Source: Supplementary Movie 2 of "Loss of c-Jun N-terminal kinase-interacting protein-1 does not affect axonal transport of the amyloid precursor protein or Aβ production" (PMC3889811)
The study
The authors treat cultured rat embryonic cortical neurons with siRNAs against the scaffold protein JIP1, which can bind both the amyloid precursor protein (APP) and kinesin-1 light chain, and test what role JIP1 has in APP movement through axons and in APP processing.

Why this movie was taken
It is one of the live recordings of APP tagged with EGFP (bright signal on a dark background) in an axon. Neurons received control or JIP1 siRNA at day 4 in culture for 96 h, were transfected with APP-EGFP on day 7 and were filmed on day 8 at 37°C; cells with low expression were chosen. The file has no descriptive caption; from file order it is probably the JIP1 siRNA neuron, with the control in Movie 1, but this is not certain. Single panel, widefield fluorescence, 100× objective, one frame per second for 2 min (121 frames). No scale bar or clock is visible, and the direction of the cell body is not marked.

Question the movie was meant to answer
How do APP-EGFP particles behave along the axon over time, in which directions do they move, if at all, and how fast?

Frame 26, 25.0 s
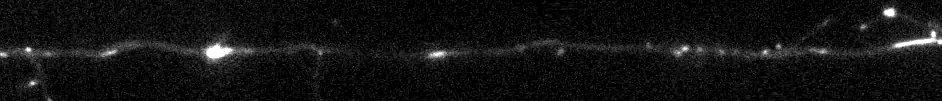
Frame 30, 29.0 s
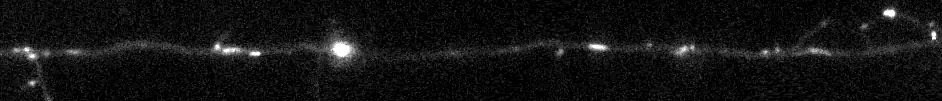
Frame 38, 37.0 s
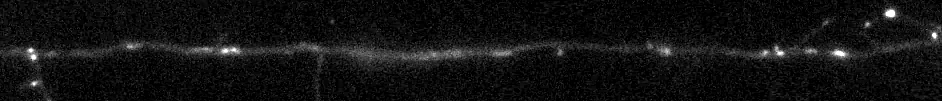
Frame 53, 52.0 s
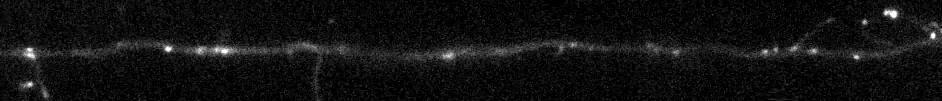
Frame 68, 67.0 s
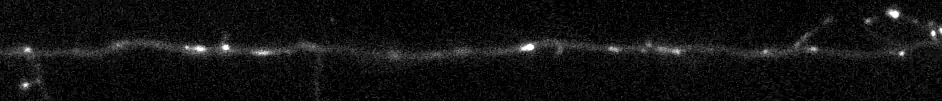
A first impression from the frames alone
The brightest APP carrier disperses in about 2 s, and its signal spreads too fast for a membrane protein. Frames: the carrier is compact and saturated at 30 s. By 33-34 s no particle is left, and a glow about as narrow as the axon spans roughly an eighth of the field on both sides. It then flattens over tens of seconds, with no fall in summed signal at the moment of loss (notes). Other carriers blur in this stretch but come through intact, so defocus alone does not explain it. Established: transmembrane proteins usually diffuse at well under 1 square micrometre per second, whereas free GFP moves tens of times faster. Inference: a 100x field is probably tens of micrometres long, so spreading over an eighth of it in 1-3 s suits a soluble EGFP species better than full-length APP diffusing in the plasma membrane after exocytosis. This weakens the fusion reading in the notes. Candidates are rupture of an overloaded organelle, sudden release of EGFP-bearing C-terminal fragments, light-induced lysis, or breakup into many fast vesicles.

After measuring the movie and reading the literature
A moving APP carrier dissolves in mid-axon
In one nerve fibre, one bright package of the Alzheimer's protein APP stopped partway and dissolved within about three seconds, and its fluorescence then spread along the fibre and probably into a side branch, seemingly faster than surface-membrane proteins usually move but slower than free GFP.

This is one event in one cell: 1 of 3 large bright carriers in this movie is lost, and 0 of 1 other movie shows a repeat. Neither the molecule that spreads nor the cause of the loss can be tested here.

What is seen: a large saturated APP carrier moving at 33 px/s brakes just past a side branch at 30-32 s and dissolves there. Saturated pixels fall from 119 to 0 in three seconds without a fall in summed signal; earlier sums are clipped, so conservation is approximate. Light then appears progressively further away on both sides, and the near side branch goes from 6.6 to 11.6 and fades. Distant axon shows no lasting rise. The other large carriers cross this stretch intact, and the one at 105-112 s leaves almost nothing behind. A further small carrier seems to cross the glow at 35-38 s, by eye.

A one-coefficient diffusion model gives about 345 px2/s, 224-458 with baseline choice. Synthetic tests separate 0, 100, 345 and 2600 and overestimate by 20-29% up to 1500, so about 275 is likelier. A paused tubule in Movie 1 looks similar, but it stays bounded at 0.5 px2/s.

Several measurements fit less well. The glow is box-like at 33-37 s and brighter ahead of a slow bulb than behind it, as a tubule would be. Point-source fits prefer 29 s, before visible loss. Some flank signal persists at 80-96 s. The second branch is too noisy to be a good control. I keep diffusion as the main description, with a tubule at 7%.

Scale is the weakest link. The named camera is 512 pixels wide, so the 942-pixel movie must be enlarged; about 0.087 um per pixel is likely, giving 2-2.6 um2/s, plausibly 1-5. Carrier speeds and spot widths pull this in opposite directions. It is about ten times an FCS value for receptors in another cell type and several times below free GFP (established knowledge).

The first reader's observation stands, though not as the brightest carrier. The inference of a soluble EGFP species is only partly supported: I give it 40% and plasma-membrane fusion 37%, practically a tie. A soluble species would also need cleavage of APP, as rupture alone would not free it.

Fig. 3, the only figure of this experiment, and the text give speed and flux only. The nearest paper opened shows receptor fusion and spreading in neurons. Left as new is a mid-axon loss of an APP carrier with a measured spread; two older axon papers were unavailable. The siRNA identity of the cell is uncertain, so nothing follows about JIP1.

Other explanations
Fusion with the plasma membrane and lateral spreading of APP-EGFP, about 37%, hardly separable from the lead. For: the common fate of a secretory carrier, stop-then-spread course, no jump expected from a cytosolic EGFP; known for neuronal receptors; branch filling fits equally well. Against: D too high unless the pixel is near 0.05 um or axonal APP is unusually mobile.
Merging with another continuous membrane such as axonal ER, about 8%; no marker, untested.
Stretching into a long tubule, about 7%. For: 50-100 px tubules occur in both movies; box-like profile at 33-37 s and brighter signal ahead of the bulb. Against: flanks and branch rise, and the Movie 1 tubule stays bounded (D 0.5 px2/s).
Breakup into many fast vesicles, about 6%. Against: similar D left and right (326, 300) and no resolvable set of tracks; 1 s sampling cannot exclude it.
Focus or display artefact, about 2%. Against: neighbouring axon widths vary by about 10% or less at the event, except early values at x 580-640, no repeated frames, other carriers pass. The widening at x 350 is unexplained but persists long after.

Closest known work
Nearest opened: PMC4217495 (passages), receptors in cultured hippocampal neurons fuse with the membrane, the spot decays in about 2 s and receptors spread laterally. Same: decay and spread along a neuronal membrane. Left as new: whole-carrier loss of APP-EGFP in mid-axon, with its spreading rate, in 1 event.
PMC3793875 (opened, passages): yardstick D for GFP receptors, HEK293 cells, not neurons.
PMC5525284 (opened, passages): method for diffusion after fusion of TfR and Langerin; no neurons.
PMC6896704 (opened, passages): related APP-EGFP transport study; searched terms found no such event.
PMC5132087 (opened, passages): axonal BACE1 carriers, tubular forms noted.
PMC8113881 (opened, no match).
PMC14840 and PMC2148163, ids tried from memory for the classic APP-GFP and membrane-protein axon papers, were not available, so the most relevant older work is unread.

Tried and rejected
Tubule stretching was tried first, from the Movie 1 tubules; lowered, not excluded, because flanks and branch rise and the Movie 1 tubule does not spread.
A box profile beat a Gaussian at 33-37 s but not consistently later. A fast-plus-slow model gave no improvement.
Recovering the enlargement from resampling peaks failed; compression blocks dominate.
Exact conservation of signal could not be tested because of saturation.
The ten searches gave no D for APP or GFP in axons.

